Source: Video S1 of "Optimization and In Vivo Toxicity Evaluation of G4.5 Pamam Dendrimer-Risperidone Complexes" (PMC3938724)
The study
The authors load the antipsychotic drug risperidone into PAMAM dendrimers (generation 4.5) as nanocarriers, and test the free drug and the complex in zebrafish larvae, looking at heart rate and brain development. Larvae were exposed to 5 µM for 24 h from 4 or 6 days post-fertilization (dpf), then returned to E3 medium; controls had medium only.

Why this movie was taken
It illustrates the heart rate measurement. Single control or treated larvae were placed in methylcellulose on a depression slide under a binocular microscope, and beats were counted every 15 s and given as beats per minute. The frames show one whole larva in transmitted light, with no fluorescent marker; colours are not reporters. Age is 8 or 10 dpf according to the caption (another passage says 8 and 9 dpf). Which treatment group this larva belongs to is not stated. One panel, 218 frames; no clock, frame interval or scale bar is given.

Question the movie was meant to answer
Can the heartbeat be seen and counted in a living larva, and what is its rate?

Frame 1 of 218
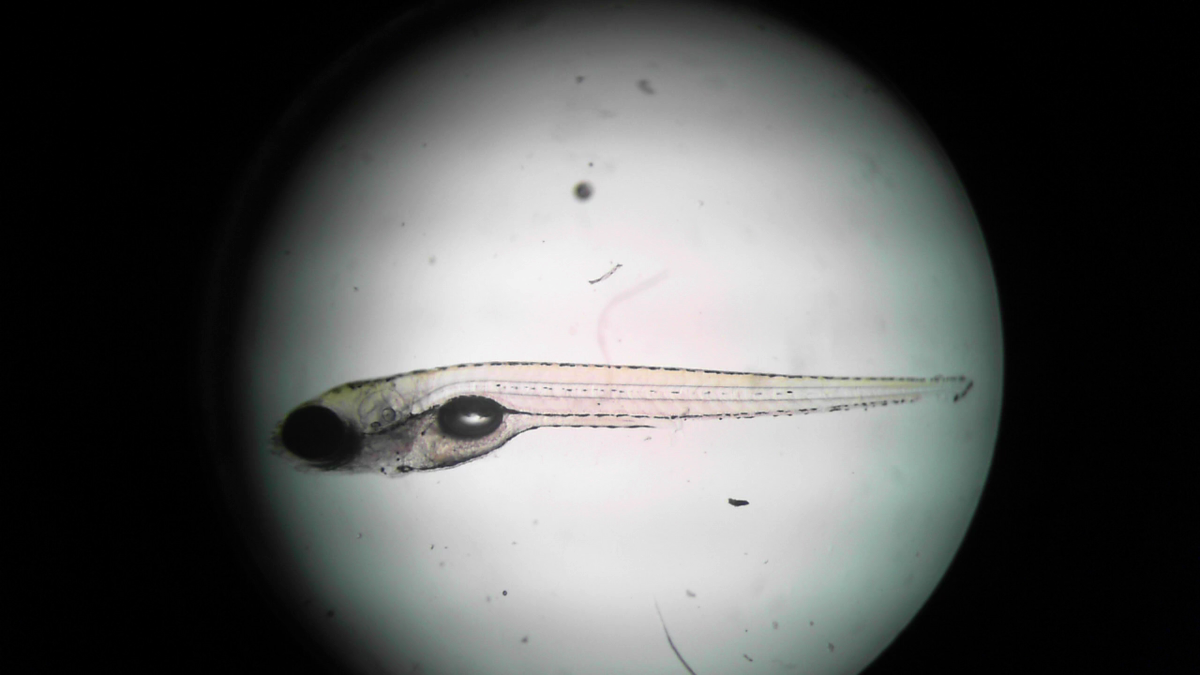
A free-living zebrafish larva is held on its side, probably by the viscous methylcellulose, so its heart can be watched through transparent tissue. The two-chambered heart lies ventrally, behind the jaw and in front of the swim bladder and gut. In zebrafish generally, pacemaker cells at the venous inflow start each beat; the wave of excitation crosses the atrium, pauses at the atrioventricular canal, then drives the ventricle, which pumps blood toward the gills. Larvae usually beat at roughly 120 to 190 per minute (PMC8533103, PMC11413934).

Risperidone blocks dopamine D2 and serotonin 5-HT2A receptors, and in other work also adrenergic receptors and the hERG potassium channel that repolarises heart muscle, so either autonomic tone or the heart itself could change the rate. The experiment asks whether dendrimer loading alters that toxicity; this larva's treatment is not stated.

The larva looks well developed: it has inflated its swim bladder, has no obvious yolk bulge left, and keeps a straight notochord flanked by segmented muscle. Melanophores line the trunk in stripes, and the ear vesicle with its otoliths sits behind the pigmented eye. No gross swelling surrounds the heart. Just in front of the gut, a blood-tinted patch in the upper rear part of the heart is probably the atrium holding blood, with the ventricle below and ahead of it, but one frame cannot show beating.

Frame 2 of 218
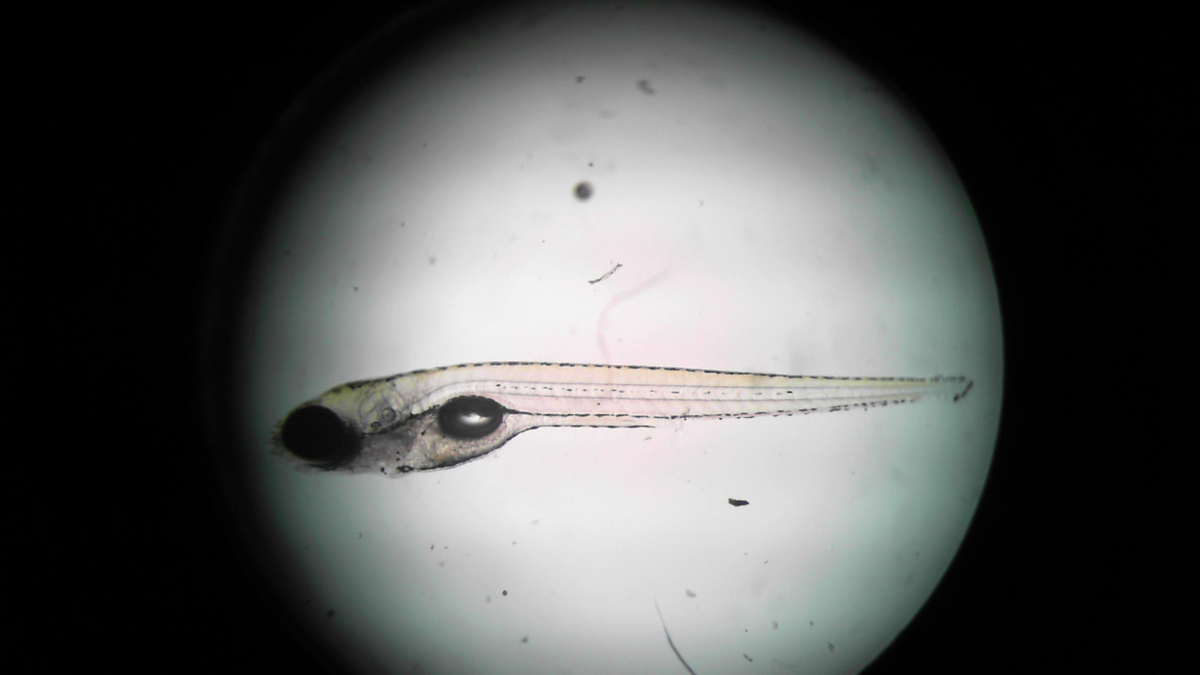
The heart has moved on through its beat within this single frame step: the blood tint in its upper rear part, probably the atrium, has faded, which fits the atrium contracting and passing its blood down into the ventricle. That such a large part of the cycle fits between two neighbouring frames means a beat lasts only a few frames, and at the usual larval rate of two to three beats per second the frames must be spaced by something like a tenth of a second.

The rest of the larva stays still. Its tail, eye and swim bladder keep their positions, so the change in the heart comes from pumping rather than from the body shifting. Two cautions apply to the stillness. A larva of this age rests between swim bouts, so one quiet interval cannot separate restraint, rest or drug sedation. Swimming bends are also side to side, and with the larva on its side they would run along the line of sight and be hard to see. The slight change in tint along the trunk matches the surrounding medium, so it reflects the camera or lighting rather than altered blood flow.

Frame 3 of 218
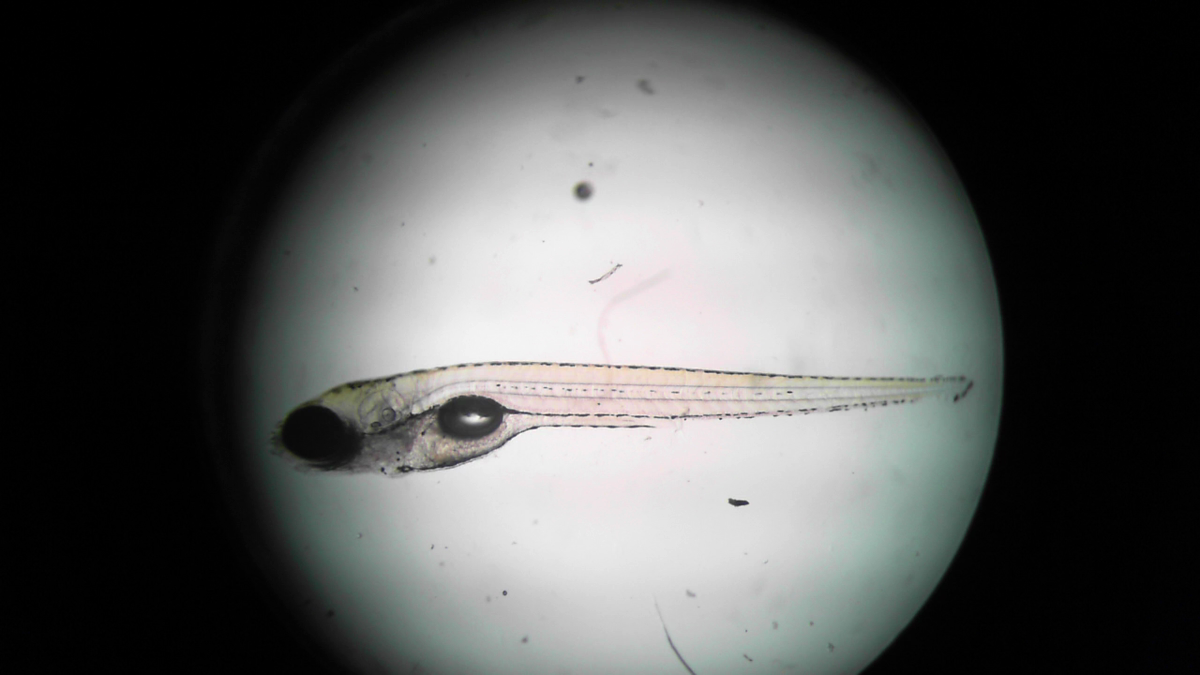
The atrium is still pale, near the emptied end of its stroke: the blood tint in the upper rear heart has not yet returned, which fits blood having passed forward into the ventricle before venous return refills the atrium. The larva's body remains at rest around it, with the trunk and tail melanophores in the same positions, so the heart is beating independently of any swimming movement. One partial beat is not enough to estimate a rate.

The tail could in principle offer a second sign of pumping, because in zebrafish larvae the caudal artery and vein run just beneath the notochord and their red cells surge with each ventricular beat. At this low magnification neither individual blood cells nor a pulse can be made out there, so the unchanged tail says nothing about whether circulation is normal or altered by treatment.

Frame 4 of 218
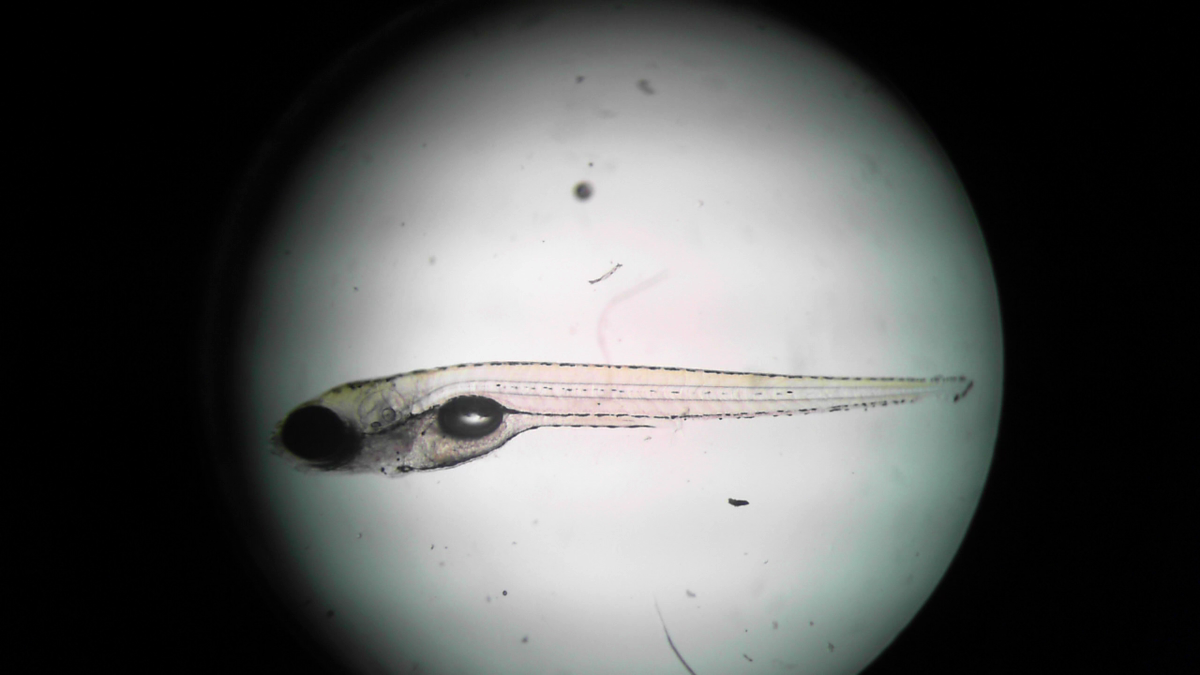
The atrium is filling again: the blood tint returns to the upper rear heart after two pale frames, as venous blood flows in between contractions. The sequence of full, empty and refilling now covers most of one beat, so this larva's heart is beating and a cycle takes about four to five frames.

The body stays at rest meanwhile: the trunk and tail keep the same posture and the eye and jaw do not shift clearly. Stillness of the body says little about the heart, because the two are driven separately. Swimming muscle contracts only when spinal motor neurons fire, whereas in zebrafish the cardiac pacemaker cells fire on their own and autonomic nerves only adjust their rate. A quiet larva can therefore have a normal, slowed or fast heartbeat, and without the frame interval this first cycle cannot tell these apart.

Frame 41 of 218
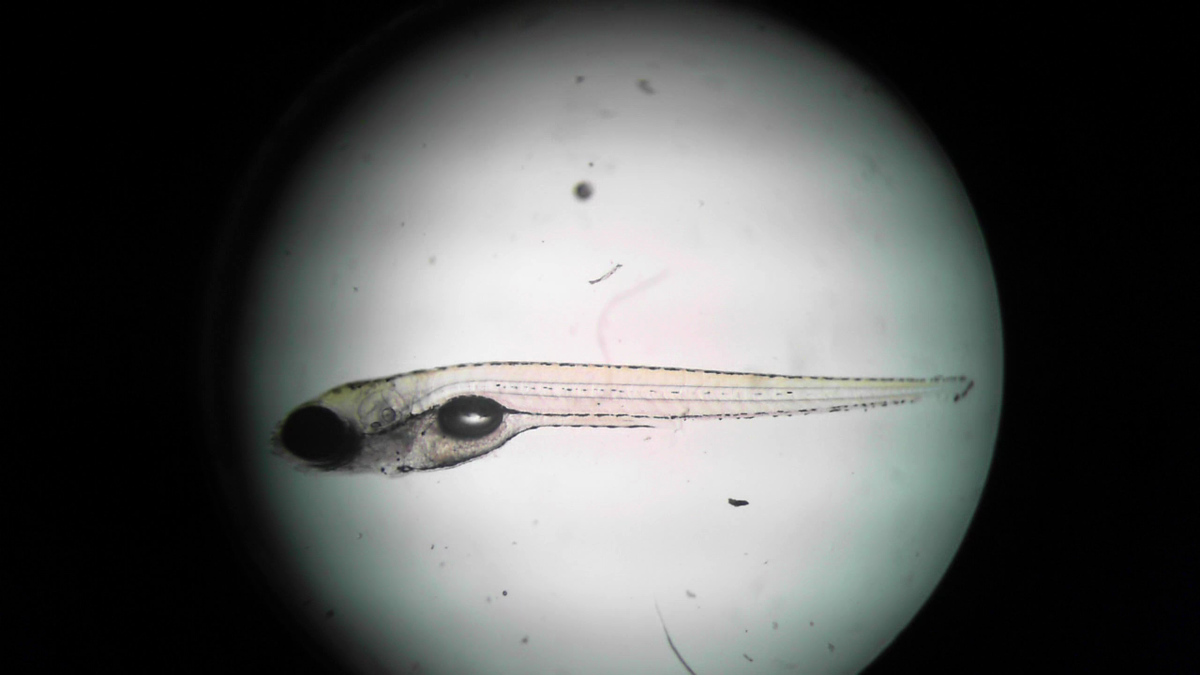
The heart has kept a steady rhythm, completing about eight beats since frame 4, one every 4.6 frames. The atrium repeatedly fills with blood and pales, and the region below and ahead of it, probably the ventricle, does the opposite, as expected when one chamber empties into the other. At frame 41 the atrium is pale and about to refill. Both regions cycle once per beat, so no beat visibly fails to pass from atrium to ventricle.

The larva was not entirely quiet either. Near frame 22 its body bowed slightly: snout and tail rose toward the back while the trunk behind the swim bladder moved toward the belly, peaking about three frames later by roughly 0.3% of body length and then relaxing over some 15 frames. A drifting stage would carry every part the same way, so this bend probably comes from a weak contraction of body muscle, with the methylcellulose slowing the recovery. The heart did not pause during it.

The heart region shows no new swelling or obvious pooling of blood. Pericardial oedema develops slowly in failing larval hearts, so its absence over so short a span says little about drug toxicity.

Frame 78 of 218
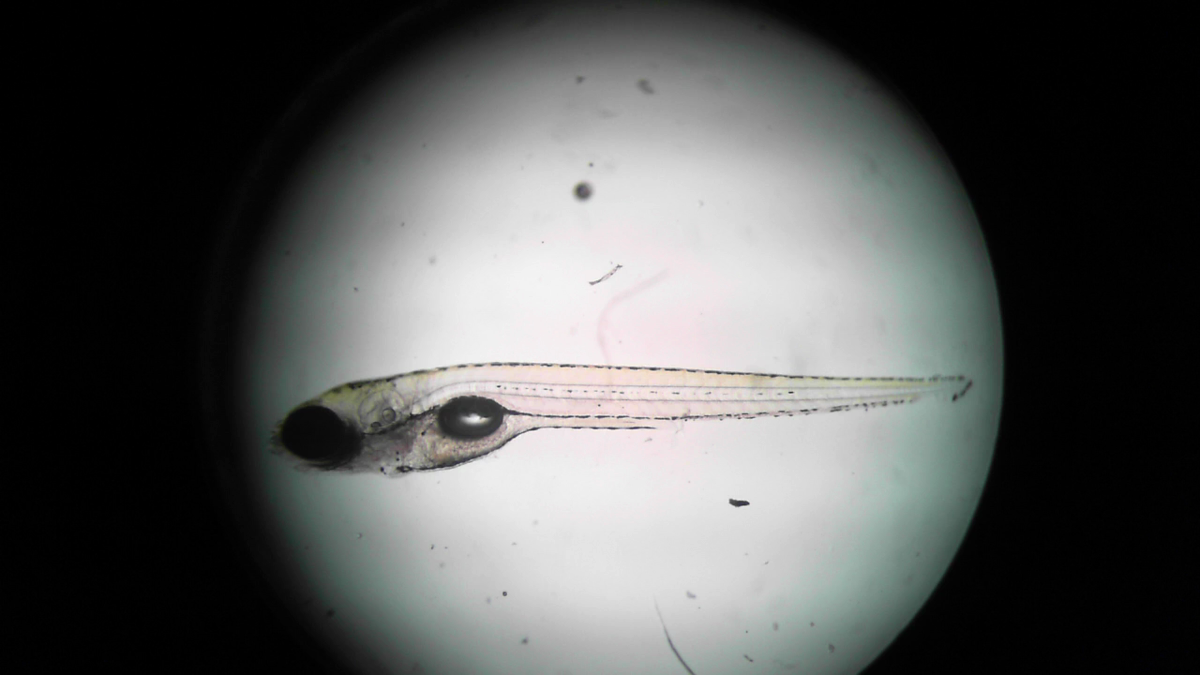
The larva is bowing its body again at this moment: since about frame 76 the snout and tail have been rising toward the back while the trunk behind the swim bladder sinks toward the belly. An identical bow passed near frames 49 to 52 and relaxed, so this is a repeated movement at an interval of about 27 frames. The same bending shape each time points to a stereotyped weak muscle contraction, not to drift, although it is far too small to be a full swim bout.

The heart meanwhile has added about eight beats since frame 41, still one every 4.6 frames, and at frame 78 its atrium is full of blood after being pale one frame earlier. With the bows coming about once in six beats, they are clearly not the heartbeat itself.

The melanophores look the same, with their pigment spread no wider and drawn in no further. In fish generally, hormones and adrenergic nerves shift this pigment over minutes, so so short a span is a weak test of any drug effect on those receptors. The swim bladder is equally full and the heart region has not swollen.

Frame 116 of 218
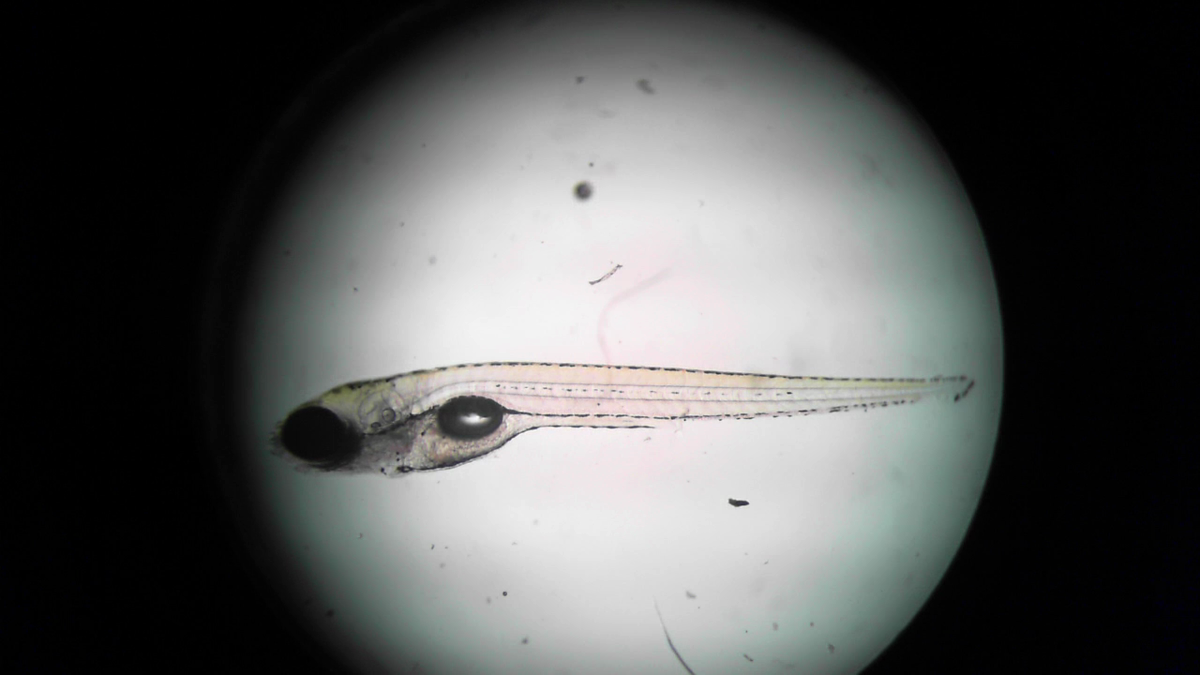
The heart keeps its rhythm, with about eight more beats since frame 78 at an unchanged 4.6 frames each; at frame 116 the atrium is full, just before it empties. Atrium and ventricle still alternate one to one. In other work, drugs that block the hERG channel often make larval hearts drop every second ventricular beat (PMC7844309); no such pattern appears here, though a milder effect on rate would not show without the frame interval.

The bow seen at frame 78 peaked one frame later and then faded, and one smaller bow followed near frame 105, so the larva still gives brief, weak body contractions between rests. It has largely straightened again by now.

The lower jaw moves only with the head during these bows, so no breathing stroke can be identified. This is not a sign of distress: in zebrafish of about this age, much oxygen still enters through the skin, and jaw pumping can be intermittent or too small to see here.

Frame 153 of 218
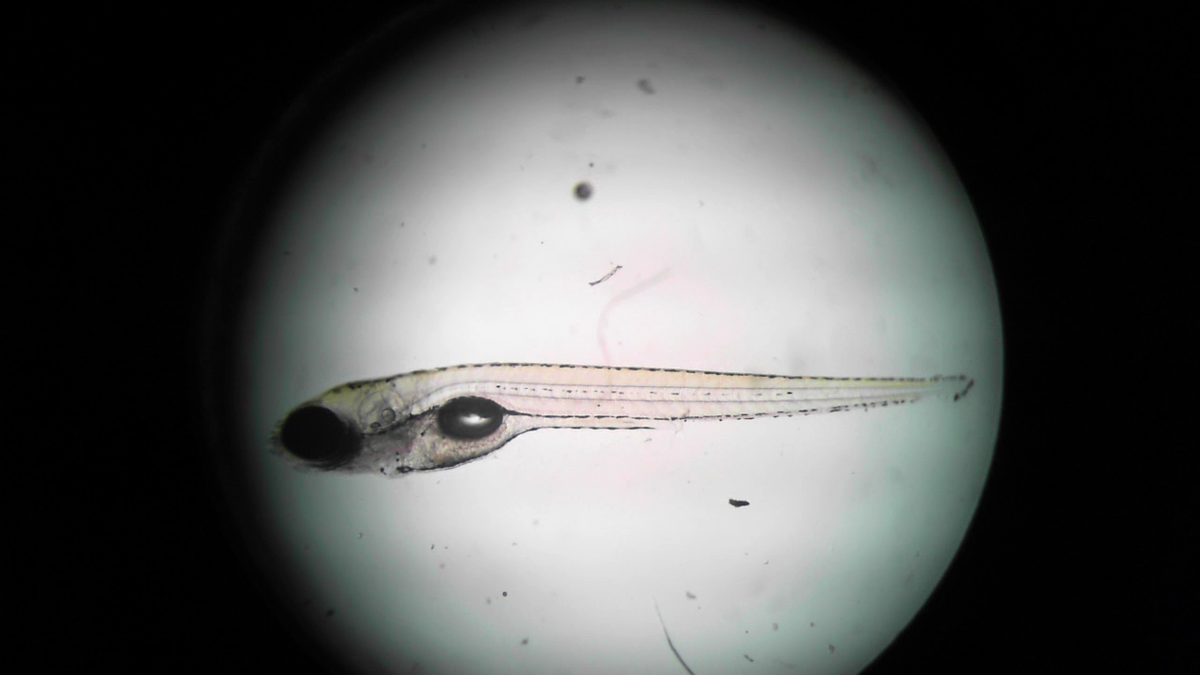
The larva has bowed twice more since frame 116, peaking near frames 129 and 152, and at frame 153 it is just starting to relax. Each bow again lifts head and tail toward the back and pushes the trunk behind the swim bladder toward the belly. The rise takes about three or four frames and the return much longer, as if a brief muscle pull were followed by slow passive recoil in the viscous medium.

The heart adds about eight beats over the same stretch, still 4.6 frames apart, without a pause at either bow; its atrium is full at frame 153 and about to contract. The pacemaker thus runs steadily while the body muscle is only occasionally active.

The gut beneath the swim bladder keeps its outline. In other work, enteric neurons of fed-stage zebrafish larvae already coordinate slow gut contractions, but such waves could easily be missed at this magnification, so this says nothing about gut activity or a drug effect on it. The fast brightness ripple in the empty medium, about three frames long, has a different period from the beat and comes from lighting or the camera.

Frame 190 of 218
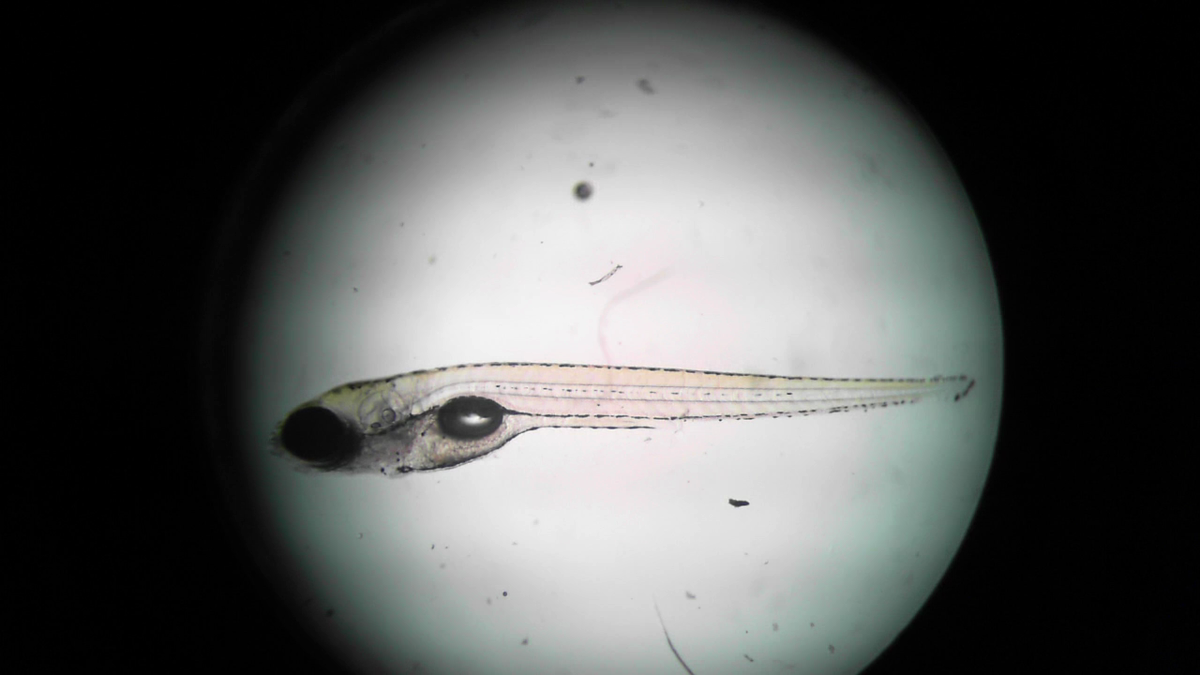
The heart continues at the same pace, adding about eight beats since frame 153, and at frame 190 the atrium is part-way through emptying. The body bowed once more, peaking near frame 174, and has relaxed again; the swim bladder is equally full, the melanophores keep their spread and no swelling has appeared around the heart.

The larva does not roll upright, although it lies on its side if, as is usual, the microscope views it from above. In other work, larvae tilted in roll right themselves by swimming or by a slight bend near the swim bladder, driven from the vestibular nucleus through midbrain neurons to hypaxial muscles beside the swim bladder (PMC10006170). That bend is sideways, whereas the bows seen here are up and down in this view, so a link is only a guess, for instance if the body is partly rolled. Viscous methylcellulose probably blocks any real turn, so lying still on its side is not evidence of sedation or a balance defect.

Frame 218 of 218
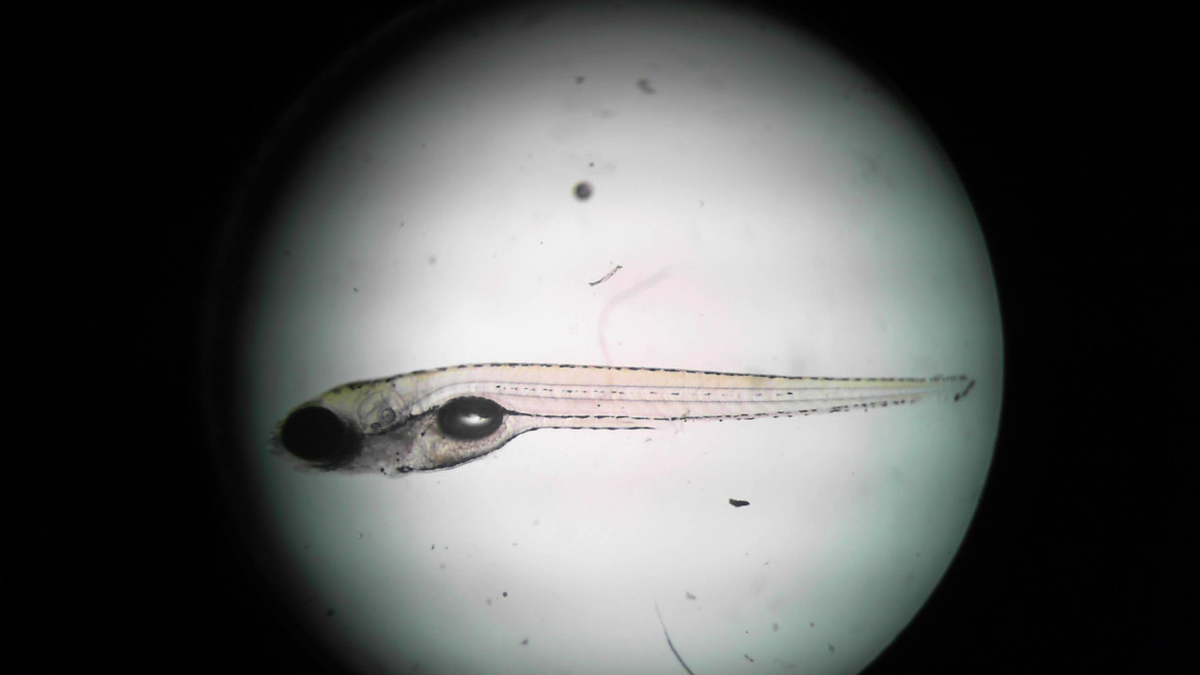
The heart ends the movie beating as it began: it adds six beats after frame 190, and at frame 218 the atrium has just emptied after being full one frame before. From frame 1 to 218 it completes about 47 beats, one every 4.6 frames, with no dropped beat and little change in spacing. Atrium and ventricle alternate throughout, so conduction between them holds one to one.

The larva bowed its body once more near frame 201, the eighth such weak contraction, and has mostly relaxed. It keeps a full swim bladder and no swelling around the heart. This argues against gross deformity or obvious fluid build-up, but a larva can look this normal while a drug alters its pacemaker rate.

The beat count can become beats per minute only with the missing frame interval: 10 frames per second would give about 130, and 15 would give about 195. With the treatment unstated and no second larva, the movie cannot show whether risperidone or its dendrimer complex affected the heart.

